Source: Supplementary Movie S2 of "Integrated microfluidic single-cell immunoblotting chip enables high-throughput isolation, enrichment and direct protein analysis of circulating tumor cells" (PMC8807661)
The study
The authors build a chip meant to isolate tumour cells from blood without labels, enrich them, and measure proteins in single cells. The sorter is a zigzag channel followed by a large semicircular channel, 80 µm high, where inertial lift, Dean drag and centrifugal forces act on cells according to their size.

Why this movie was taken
It tests the sorter with real cells, after tests with 10 and 24 µm polystyrene particles. Red-cell-depleted blood (white blood cells, WBCs) spiked with MCF-7 human breast cancer cells is pumped at 1.4 mL/min; the main text gives a WBC to MCF-7 ratio of 10:1. It is a single greyscale high-speed microscopy view near the outlets, where the channel splits at a bifurcation into an inner outlet (550 µm wide) and an outer outlet (950 µm wide). From the widths, the narrower left branch is probably the inner one, but it is not labelled. No fluorescent marker is shown. Frame interval and scale bar are not given; a clock at top left is barely legible.

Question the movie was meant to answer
Where across the channel do cells of different sizes travel as they reach the outlets?

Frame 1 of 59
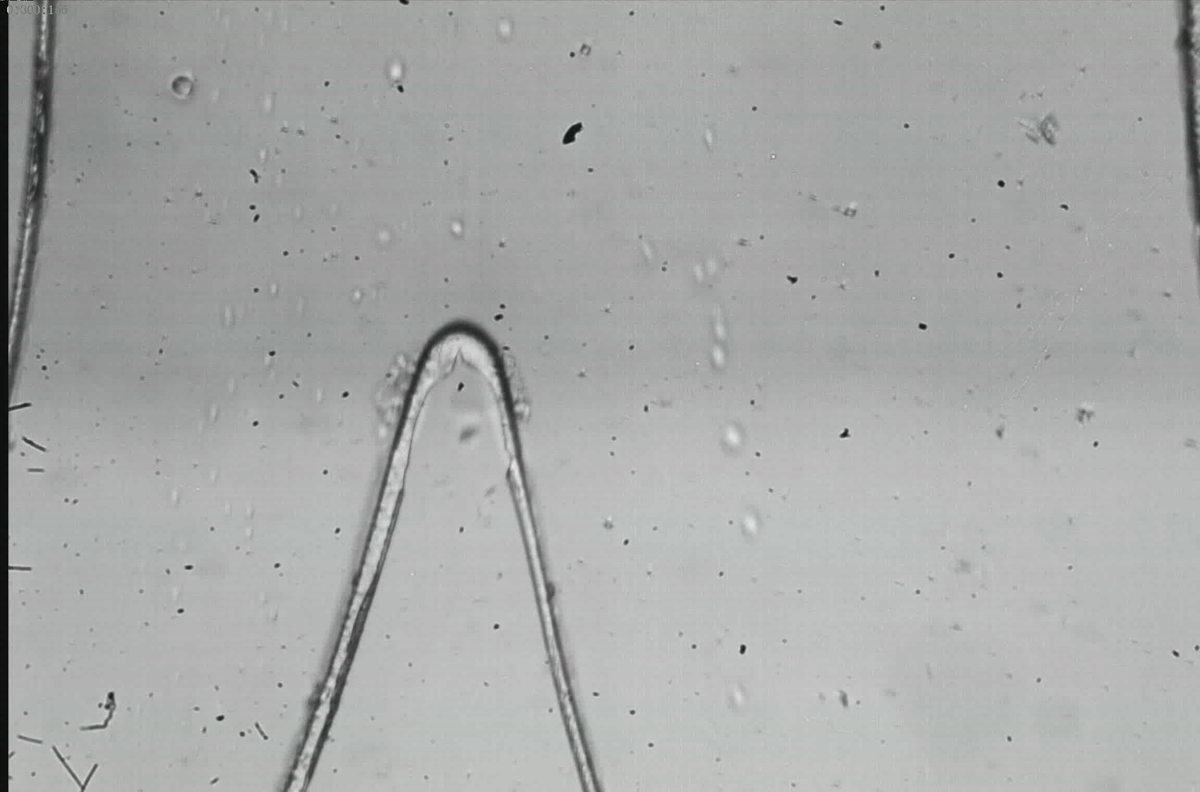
The system is a mixed suspension of white blood cells and MCF-7 breast cancer cells, carried passively to a fork where their position across the channel decides their outlet. The cells neither swim nor crawl here; size is the property being read. White blood cells are generally about 8-15 µm across and MCF-7 cells often 15-20 µm, and inertial lift rises with size more steeply than Dean drag from the curved flow, so larger and smaller cells should settle into different lanes. The test is whether living cells, which deform and vary in size, separate as rigid beads do.

Sorting already appears established upstream. Small, faint cells are spread across the flow feeding the narrower, probably inner, branch. Larger, brighter cells form a loose file entering the wider branch, and are probably MCF-7, though without a marker large white cells or doublets remain possible. The separation is incomplete upstream, where a few bright cells lie nearer the divider's line or to its narrow-branch side, their outlet still undecided. Cells look drawn out along the flow, probably mainly from motion blur rather than deformation. Granular material at the divider tip is probably cells or debris caught where flow stagnates, whereas the sharp dark specks are probably fixed dirt.

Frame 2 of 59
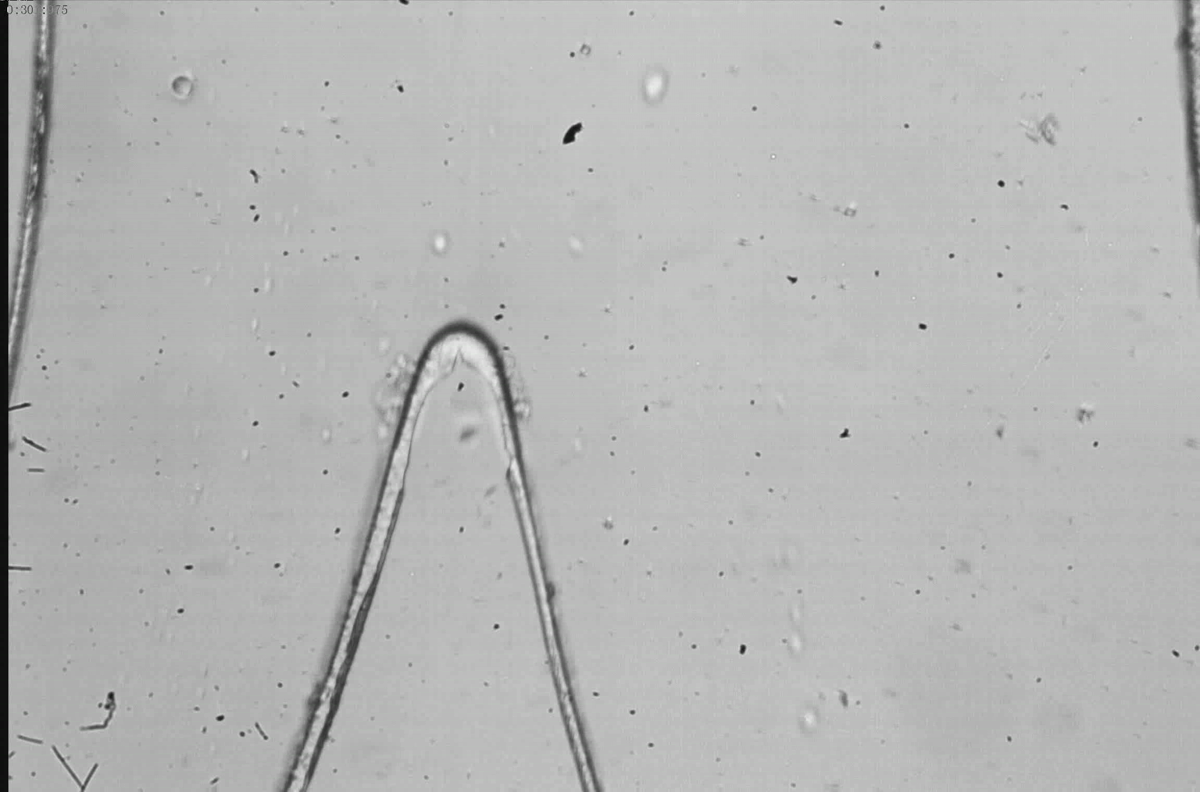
The flow carries cells past the fork without visibly reshuffling their lanes, so this junction reads out a sorting set upstream. The loose file in the wider branch probably reappears farther downstream with similar spacing, displaced by about a quarter of the channel width and drifting outward with the diverging branch. That match suggests the cells are following streamlines, not migrating across them, although they are fainter now, perhaps because their depth relative to focus changed.

A new large, bright cell is entering on the wider-branch side. Its size and lane fit MCF-7, but a white-cell doublet could look similar. Small, faint cells, probably white cells, still populate the narrow-branch side. The boundary remains imperfect: a fairly bright cell is heading almost straight for the divider, slightly toward the narrow side, and a fainter one lies on the wide side. The granular clumps flanking the divider tip stayed put, supporting the view that this material is stuck there.

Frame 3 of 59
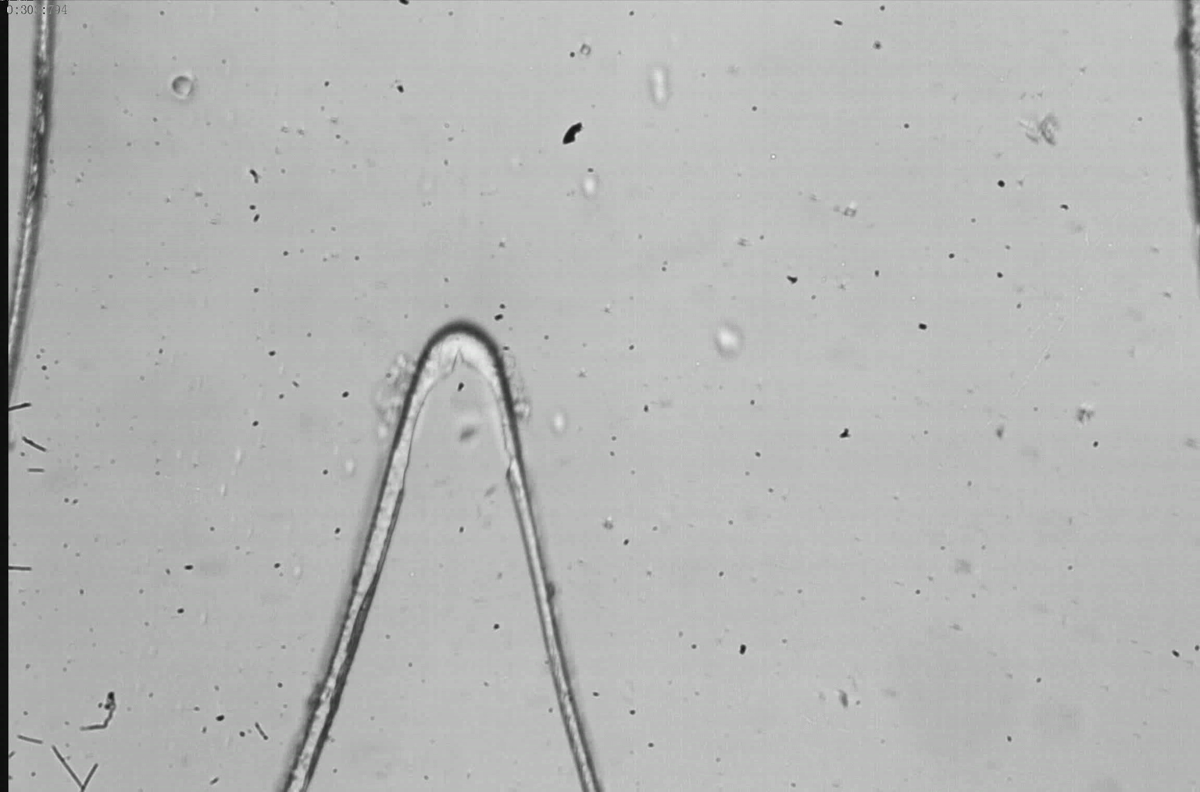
The flow keeps delivering large cells along the same lane, which supports size-dependent focusing upstream. The large cell that entered in the last frame has travelled past the divider tip into the wider branch, drifting outward with the expanding stream. Another bright cell, about four times longer than wide and faintly two-lobed, now occupies nearly its former position. It is probably two touching cells, since the round cell ahead of it is far less elongated. The earlier file has left the view, as expected at this speed. These cells fit MCF-7, though size alone cannot prove it, and a pair of white cells could look like the long one.

Small cells feeding the narrow branch, probably white cells, have also moved downstream and toward that side. The cell that was heading for the divider did not join them: it slid around the tip and now runs close to the divider on the wide side. Lying slightly to the narrow side of the tip therefore did not commit it to the narrow branch. A cell of intermediate brightness is approaching between the lanes, suggesting a graded boundary.

The round, sharply outlined object upstream of the narrow branch has not moved; it is stuck and says nothing about sorting.

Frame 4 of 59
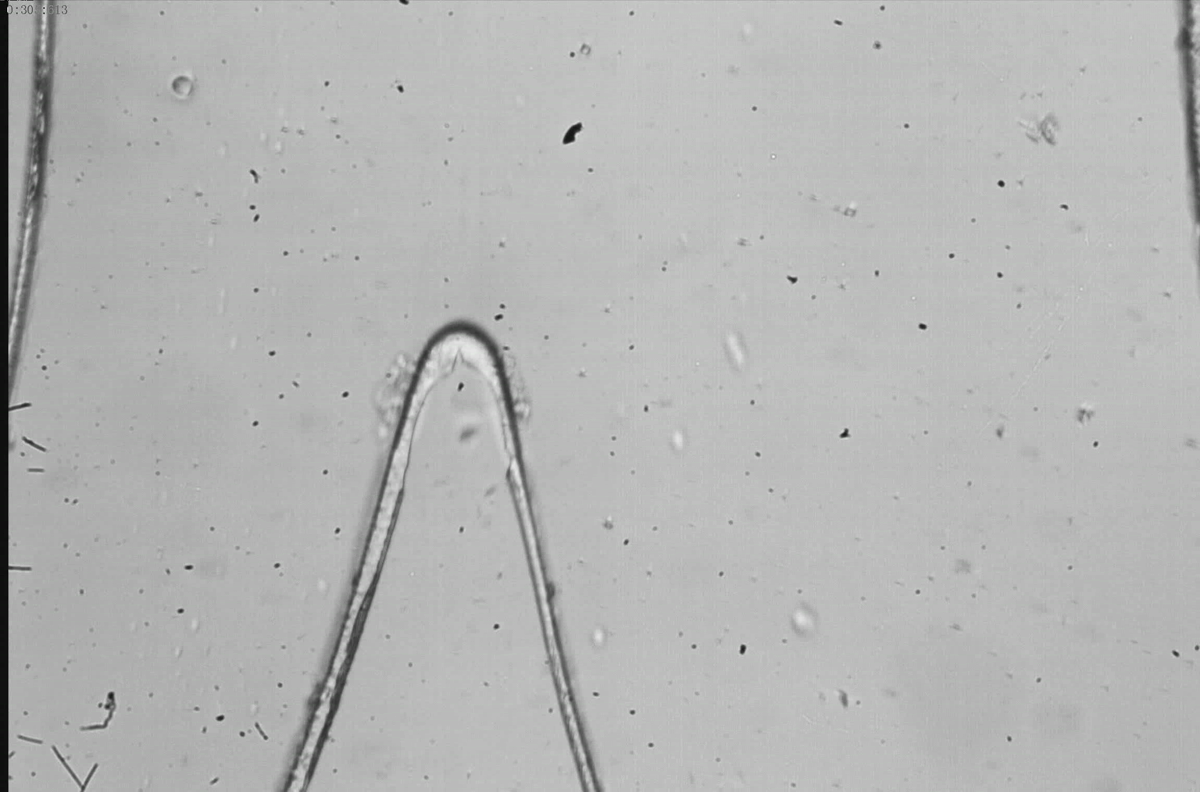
The diverging flow carries four cells down the wider branch in the same side-to-side order, so the fork preserves the upstream sorting. The two large cells and the intermediate one advance by similar distances, while the smaller cell beside the divider travels about a fifth less, as expected in slower flow near a wall.

The intermediate cell's fate is now clear: it passed the tip into the wider branch. With the smaller cell beside the divider, it shows that this outlet is not reserved for the largest cells. Both could be white cells or small MCF-7 cells, so if white, they would lower purity.

One earlier reading needs correcting: the elongated cell keeps its shape while an equally fast neighbour stays round, so motion blur alone cannot explain it. It has also tilted along the diverging flow, and is probably a doublet or a deformed cell. Only faint cells appear in the narrow branch, too faint to match individually. Just one faint cell follows in the large-cell lane, suggesting irregular arrivals.

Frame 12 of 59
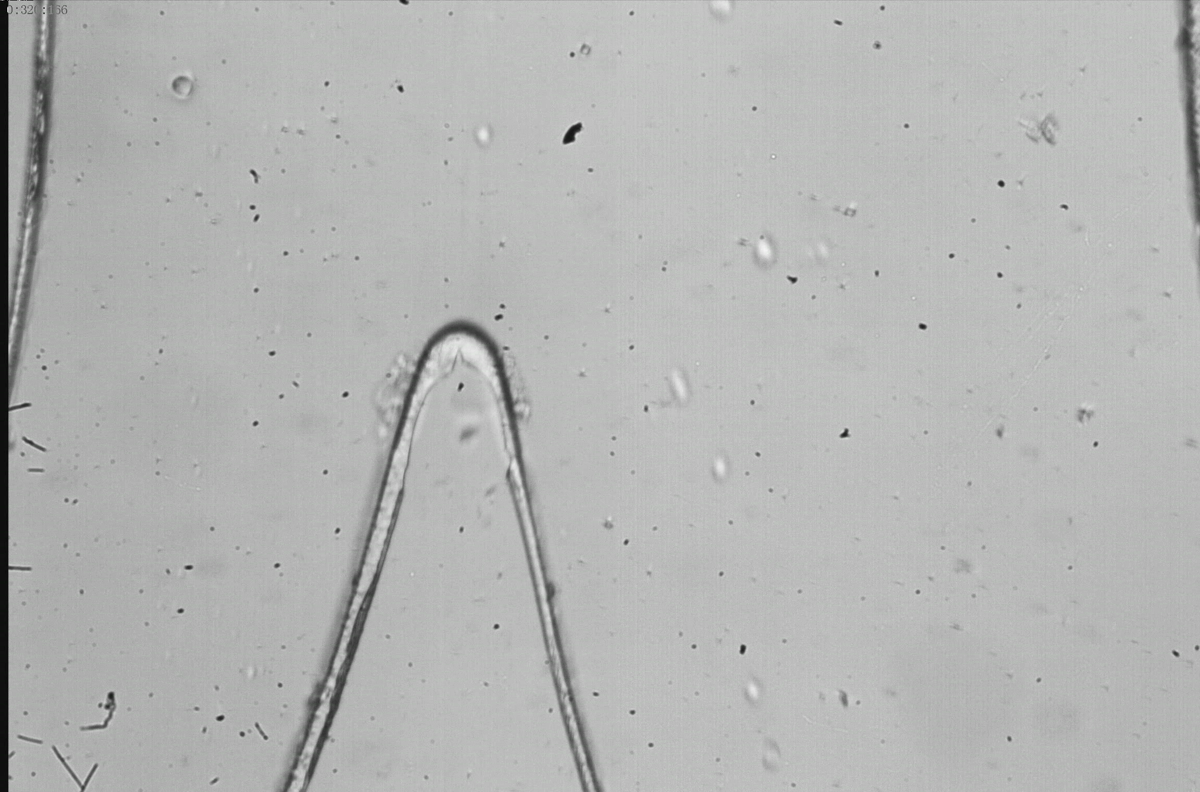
The sorter now receives cells in bursts, some of them in clumps, and sends nearly all of the brighter ones into the wider branch. This supports irregular arrivals. In one burst, roughly eight cells cross into that branch together. Later, a tight clump of about three cells arrives and stays together past the fork. Just behind it comes a rosette of about five, which also passes as a unit but begins to open farther down.

MCF-7 cells are epithelial and adhere through E-cadherin, a calcium-dependent adhesion molecule [PMC1968539], so incomplete dissociation could leave such clumps, though white-cell aggregates are possible. A clump can focus like a larger particle: in another inertial channel, tumour-cell doublets migrated about twice as fast as single cells [PMC10145537]. Even small cells could therefore reach this outlet if they are stuck together. The clumps also make a doublet more likely for the elongated cell seen earlier.

Bright cells fill only the inner part of the wider branch, near the divider, leaving its outer side almost empty. Their lane therefore lies close to the dividing streamline, probably explaining the imperfect cutoff. One bright cell is now heading for the tip, its outlet undecided; only faint cells are visible in the narrow branch.

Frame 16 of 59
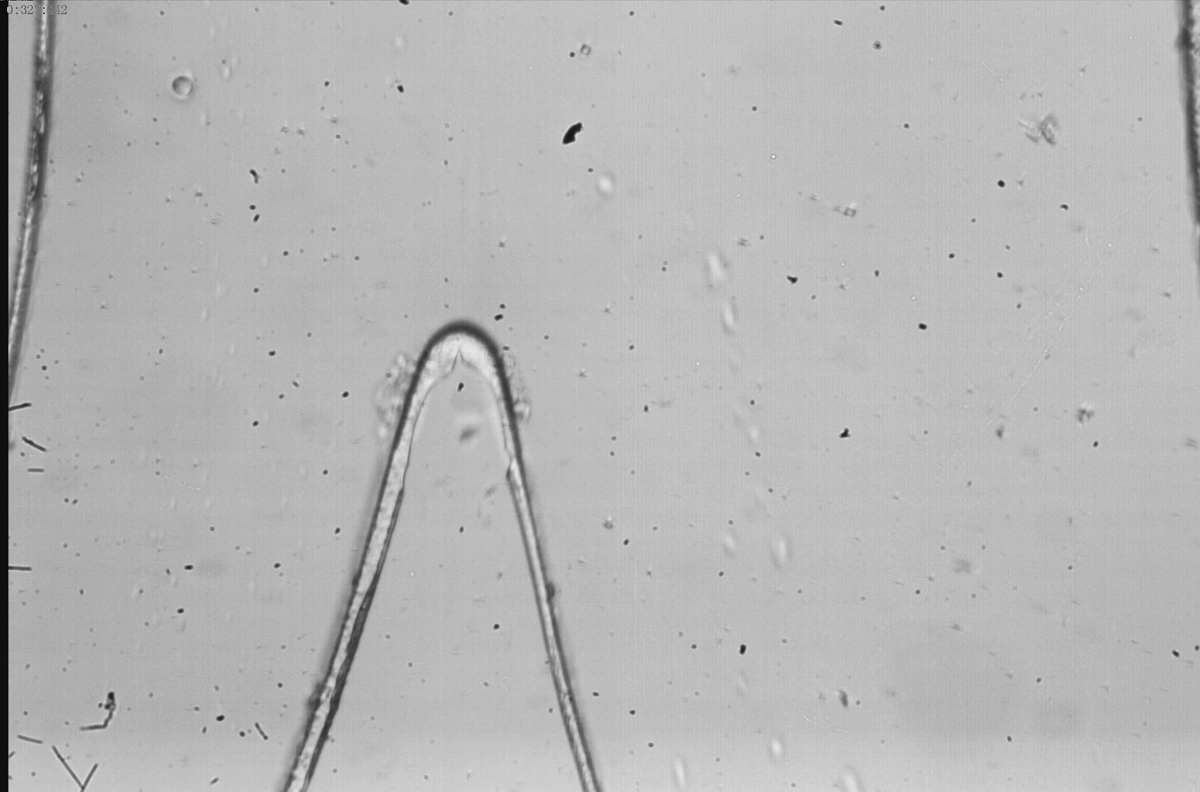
The flow sweeps even cells lined up with the divider tip into the wider branch, so the dividing streamline curves across from the narrow-branch side. The previously undecided cell was carried past the tip on the wide side. A later cell that started slightly to the narrow side of the tip's line followed it there. Position relative to the tip is therefore a poor predictor of the outlet.

Another burst arrived, including a close single-file train. Its members still follow one another past the tip with little change in order, as expected of cells carried along streamlines. The train may be a hydrodynamic one, or a loosened clump.

The largest cells, most likely MCF-7, tend to run farthest out, with smaller bright cells between them and the divider. This supports a graded, size-dependent spread, and suggests that a slightly shifted split could exclude some smaller cells. Only faint cells remain visible on the narrow side.

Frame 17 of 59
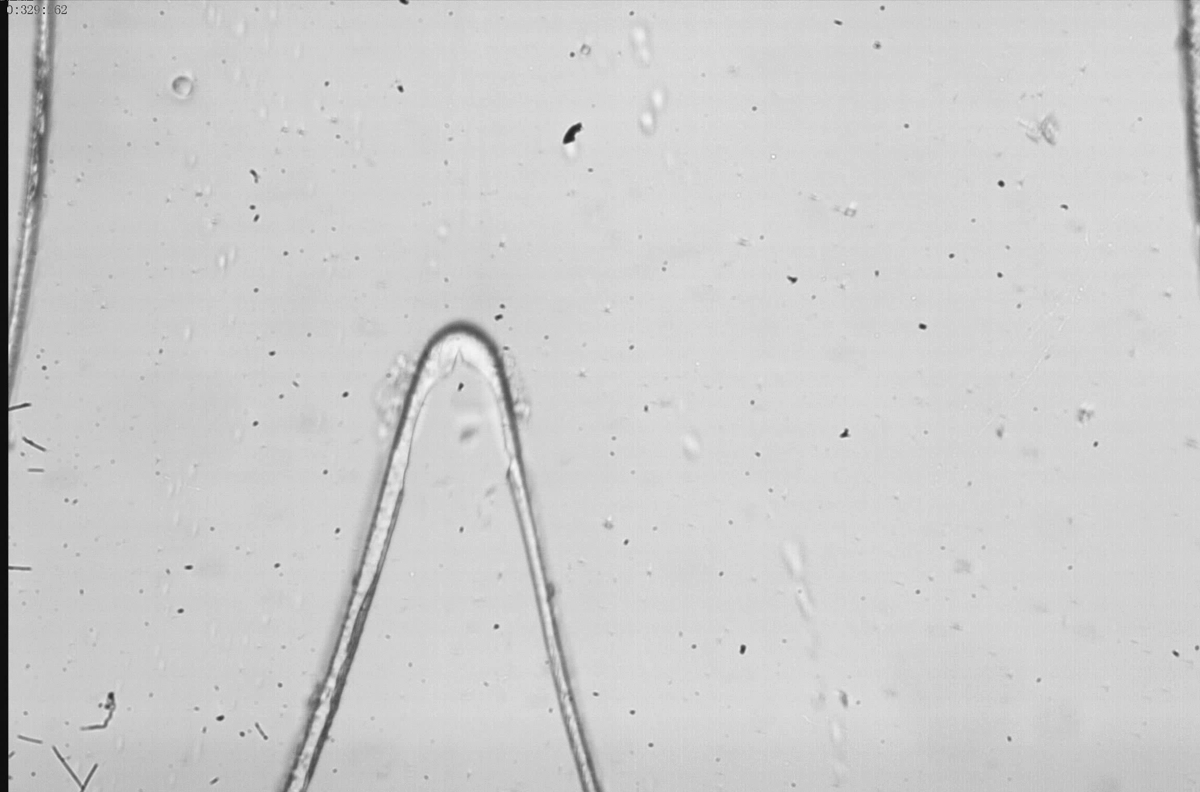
The single-file train of large cells rides the diverging streamlines intact. Its leaders have advanced well down the wider branch with the same order and close to the same spacing, drifting outward together. The trailing bright cell nearer the divider passed the tip into the same branch but travelled about a tenth less, consistent with its slower lane. Holding formation while moving as fast as the flow argues for passive transport, with no visible migration across lanes. If the barely legible clock counts milliseconds, this step took only about 2 ms, leaving little time for re-sorting.

A new burst of three large, bright cells, including a close pair, is entering the same lane, with a smaller one nearer the divider. Small, faint cells now show more clearly in the narrow branch, partly because the image is brighter. Probably white cells, they are scattered rather than filed, as expected if weaker lift focuses them less tightly. One faint cell is approaching just narrow-side of the tip, its outlet undecided.

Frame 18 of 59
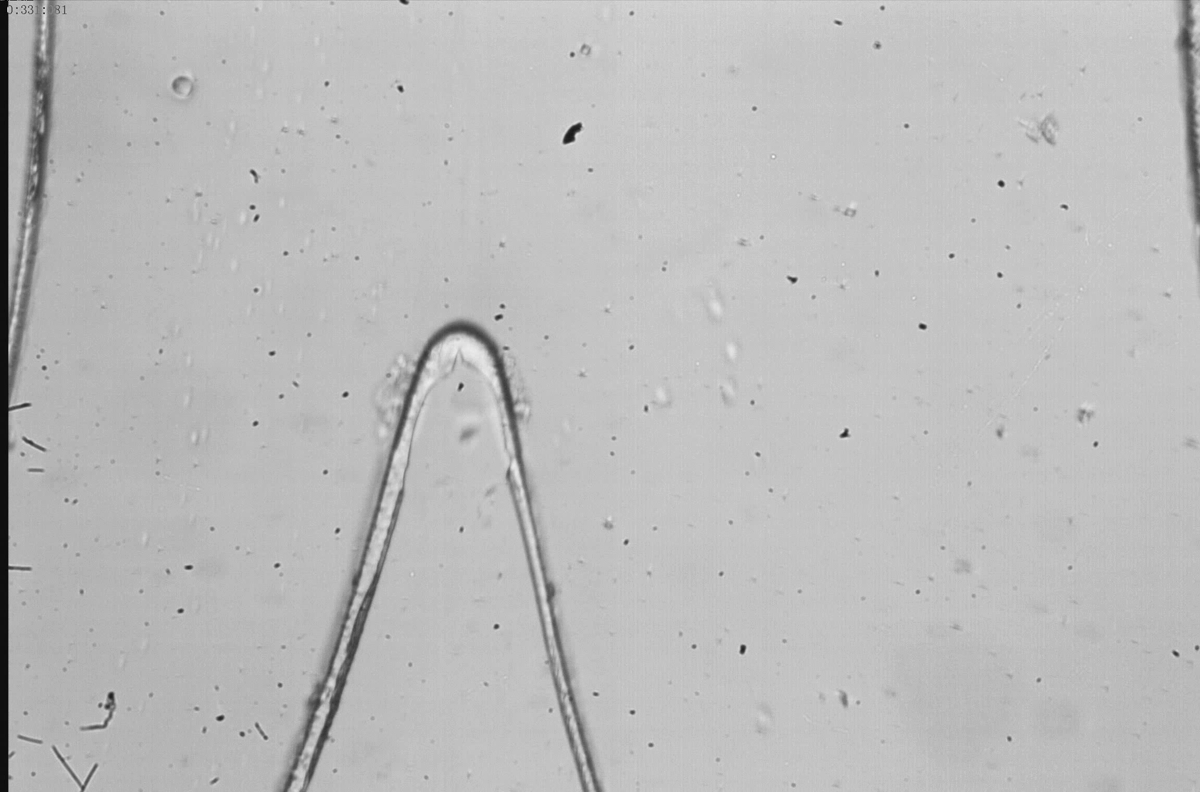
The flow carries the three large cells past the tip into the wider branch, in order and drifting outward together. The close pair has loosened, its gap growing by about 60% as its leader pulls ahead. These are therefore probably two separate cells, not an adherent doublet. The leader has also turned dimmer with a dark rim, so it probably rides at a slightly different depth, and so in faster fluid. The smaller cell nearer the divider followed into the same branch and remains nearest the divider, so lateral order again survives the fork.

On the narrow side, small, faint cells, probably white cells, continue downstream. A close pair appears to have entered that branch, advancing only about two-thirds as far as the large cells. The match is tentative, but slower streams there, or cells lying closer to the floor or roof, could explain the lag.

The faint cell near the tip can no longer be identified, so its outlet remains unknown. The earlier train has left view, and no comparable burst follows, another sign of irregular supply.

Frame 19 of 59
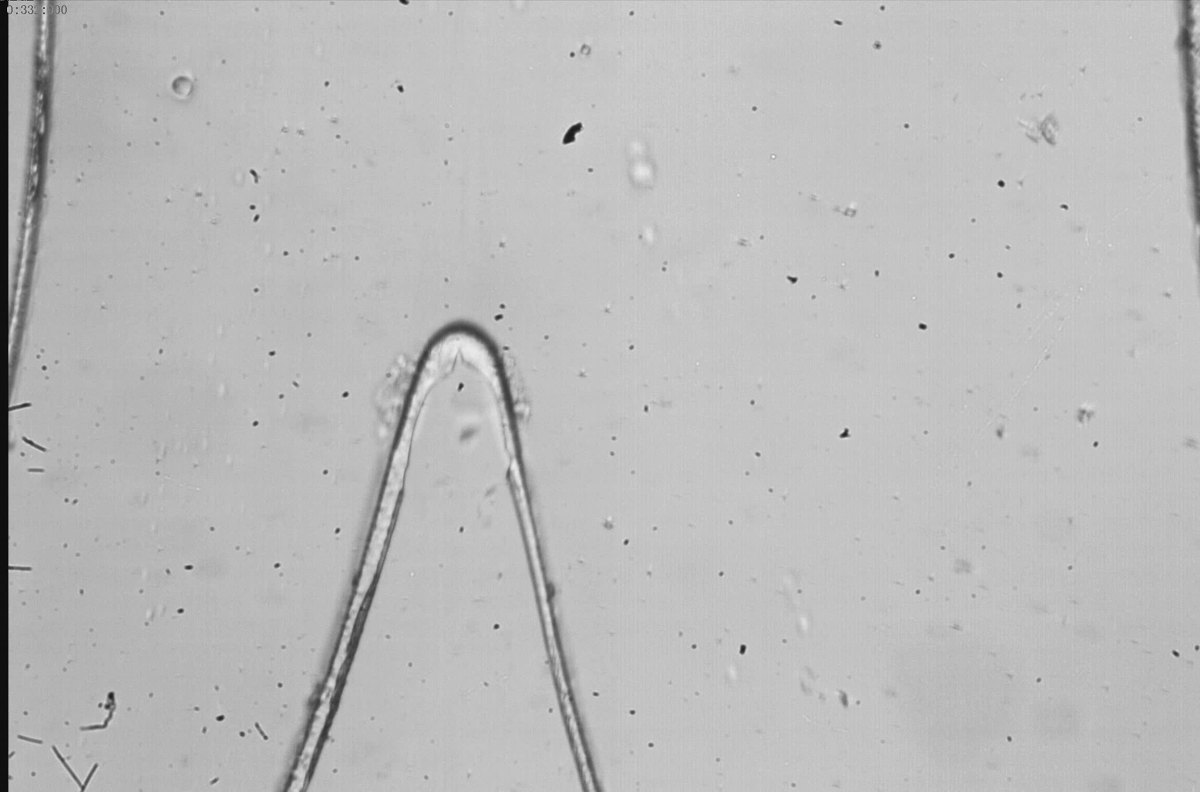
The flow keeps the trio and its smaller companion in the wider branch, where they drift outward at nearly equal speeds. The smaller cell remains nearest the divider but no longer lags clearly, so its lane is not consistently slow. Within the trio, the leading gap widens further while the rear cell closes up, supporting separate cells in slightly different streams. They have faded, as cells in this branch generally do on their way down, so the fading probably belongs to the focus or lighting of the view and not to the cells. Only the leader, now dark with a bright edge, looks clearly out of plane.

Supply has resumed after only a brief gap: a large, bright pair, touching or nearly so, enters the wide-branch lane behind a smaller cell. The pair fits MCF-7 or a doublet. Another bright cell at the upstream edge lies closer to the divider's line, its outlet undecided.

If the clock counts milliseconds and the view spans roughly 1.5 mm, cells travel near 0.2 m/s, close to the mean expected at 1.4 mL/min. That supports passive carriage. Narrow-branch cells remain faint, giving no new evidence about purity.

